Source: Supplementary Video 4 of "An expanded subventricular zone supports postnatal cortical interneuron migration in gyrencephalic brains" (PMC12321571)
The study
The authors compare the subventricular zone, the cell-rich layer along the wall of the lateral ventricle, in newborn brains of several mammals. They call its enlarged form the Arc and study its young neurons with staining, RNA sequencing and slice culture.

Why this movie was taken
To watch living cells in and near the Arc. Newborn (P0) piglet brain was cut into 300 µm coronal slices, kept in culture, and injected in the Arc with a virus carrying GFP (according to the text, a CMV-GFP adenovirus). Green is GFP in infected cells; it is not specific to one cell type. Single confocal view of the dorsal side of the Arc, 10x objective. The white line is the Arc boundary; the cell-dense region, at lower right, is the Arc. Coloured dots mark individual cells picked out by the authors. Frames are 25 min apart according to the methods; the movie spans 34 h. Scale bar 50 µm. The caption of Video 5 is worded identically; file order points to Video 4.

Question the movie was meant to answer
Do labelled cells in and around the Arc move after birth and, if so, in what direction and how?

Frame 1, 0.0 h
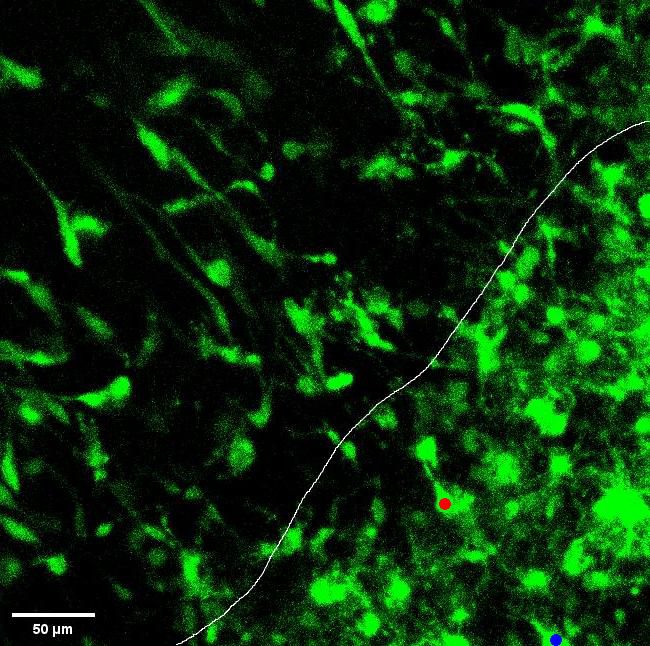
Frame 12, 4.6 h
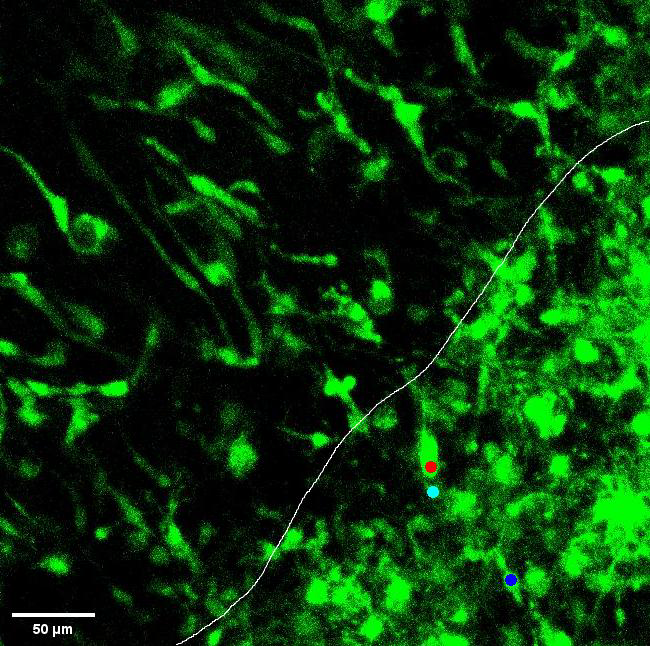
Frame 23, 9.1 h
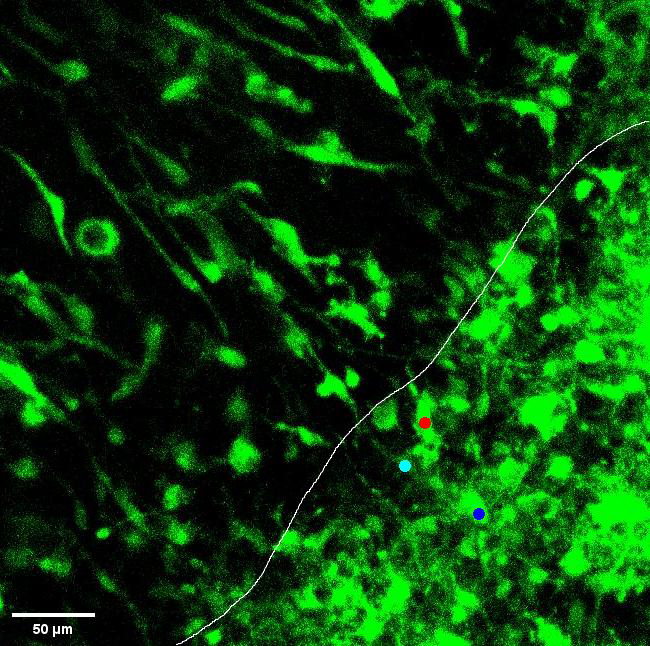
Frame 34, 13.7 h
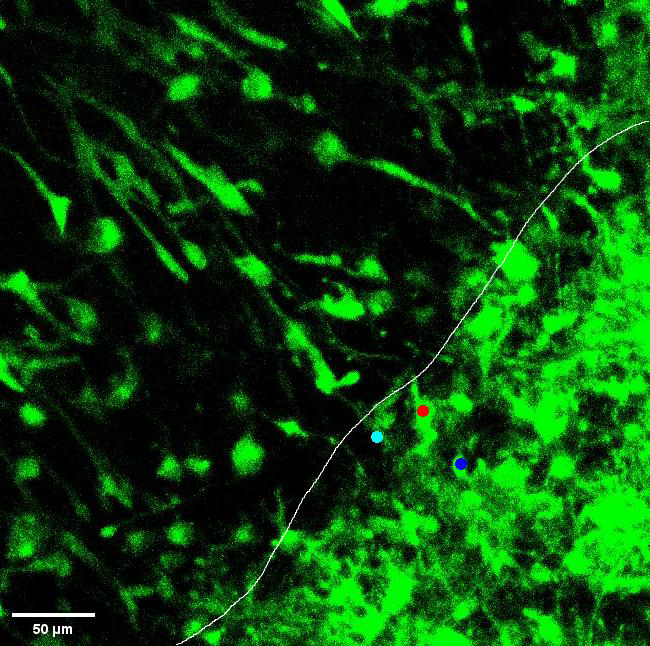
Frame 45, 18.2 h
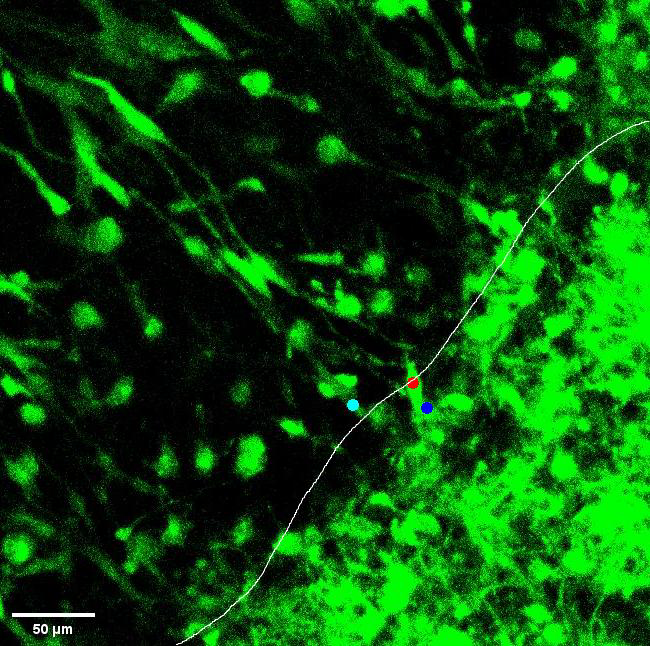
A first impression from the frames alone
One spindle cell appears to make a round trip: about 80 µm toward the Arc, a pause, then back out along nearly the same line. Seen: a bright spindle soma advances toward the Arc between about 0.8 and 8.7 h, stops beside the bulb-tipped piece well short of the border, and stays there until about 10.8 h. A process lengthens from its outward end, and the soma then slides back, regaining roughly its starting position by about 16 h. The notes describe the inward and outward legs separately. Followed continuously, they look like one cell reversing polarity, its former rear becoming the leading end. Inference: the two-way traffic may come partly from individual cells that patrol and reverse, not from separate inbound and outbound populations. Reversal without turning the soma would suit a bipolar cell that swaps its leading process. Caveat: between about 2.9 and 6.6 h a second spindle overlaps it, so the tracks could have been exchanged.

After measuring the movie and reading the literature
A young brain cell turns back near the Arc
In a slice of newborn pig brain, one spindle-shaped cell outside the Arc crawled about 94 µm toward it, paused for nearly two hours, lengthened a process from its rear and crawled back along the same line, and two neighbouring cells probably did something similar.

First, what could not be tested: cell type, centrosome position, depth, and frequency. The raw stacks and stains of these cells are not available, and no second observer tracked them. Video 5 gave no clear second case (0 of 1).

The Arc is presented as a source from which young interneurons leave for the cortex, and the authors mark cells doing so. The finding concerns an unmarked spindle cell outside the border.

That cell does make a round trip. It moves 94 µm inward in 9 h, with a stall on the way, stays still for nearly 2 h beside a bulb-tipped piece, and moves 97 µm outward by 16 h, passing 6 µm from its start before going on. It turns about 86 µm short of the border. The first reader feared exchange with an overlapping spindle. In every frame the dim neighbour stays distinct. At the one large jump, fluorescence leaves the rear and appears in a swelling ahead, as when a migrating interneuron moves its nucleus. The unchanged total is within measurement noise and some pixels are saturated, so I put one-cell identity at about 90%. Drift is too small.

At the turn the outward side is short, then a process lengthens from it, and about 2 h later the soma follows. The soma does not swing round. Polarity reversal is inferred from shape; neighbours contaminate the length measurement before and after this interval.

Of 4 bright cells followed inward, 3 came back and 1 stopped at the border. Only the focal return is secure. Cell 3 went 68 µm in and retraced its line, but met another body near its turning place. Cell 2 nearly touched the border, waited and left, but passed other cells. Their different turning times argue against a shared disturbance.

So some of the two-way traffic in this field comes from individuals that reverse. 'Patrol' goes too far: each made one clear trip. Contact may cause turning, but that is untested.

The paper reports outward leading processes and unsigned speeds; Fig. 3 and Supplementary Figs. 13 and 14 do not show reversal. The behaviour itself is known: embryonic mouse interneurons turn back on contact and dive toward the ventricle before returning, and polarity reversal through a new process is described in culture. What remains new is the setting, at the edge of the postnatal piglet Arc.

Next: signed tracking of all cells in the raw stacks, then staining of the same cells.

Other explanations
1. Two cells exchanged: focal about 8%, cell 3 about 25%, cell 2 about 35%. Focal: against, continuity and the rear-to-front fluorescence exchange; for, one plane, dim spindle overlap, saturation.
2. Drift or tissue flow: under 2%; stationary bulb moves 3.6 µm, turns occur at different times.
3. Non-neuronal cell, such as an oligodendrocyte precursor: about 25%. No stain of these cells.
4. Culture effect (cut surface, medium, infection) as contributor: about 40%; not testable here.
5. Turning caused by contact: the focal cell stops at the bulb-tipped piece and cell 2 beside round bodies. 2 of 3, no control, untested.

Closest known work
Nearest: PMC1950908 (opened, passages). Embryonic mouse interneurons turn back on contact with radial glia (11-19% by contact type), pause then turn back, and move toward the ventricle before returning to the cortical plate, citing Nadarajah 2002. Same: ventricle-ward trip and return. Left as new: only the setting, the edge of the Arc in newborn piglet, with one cell followed there and back.
PMC10695954 (opened): cultured mouse interneurons; branch from soma/swelling, nucleus enters, former leading process retracts, including polarity reversals. Same mechanism.
PMC2780296 (opened): mouse subventricular zone; about one third of motile cells exploratory.
PMC3236753 (opened): neonatal mouse marginal zone; no preferred direction.
PMC5436574 (opened): infant human Arc slices, adenoGFP; nucleokinesis and about 100 µm travel; no reversal in passages read.
PMC12321571 (source, opened).

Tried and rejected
An automatic nearest-peak tracker jumped to neighbours in frames 1-20 and after 37; discarded. Waypoint-guided tracks depend on my visual linking, with no blind second tracker. Registration on the crescent and bulb pair was unreliable as moving cells entered the patches. A later in-and-out at upper left, 20-32 h, was not claimed because spindles overlap. No reversal rate was attempted.

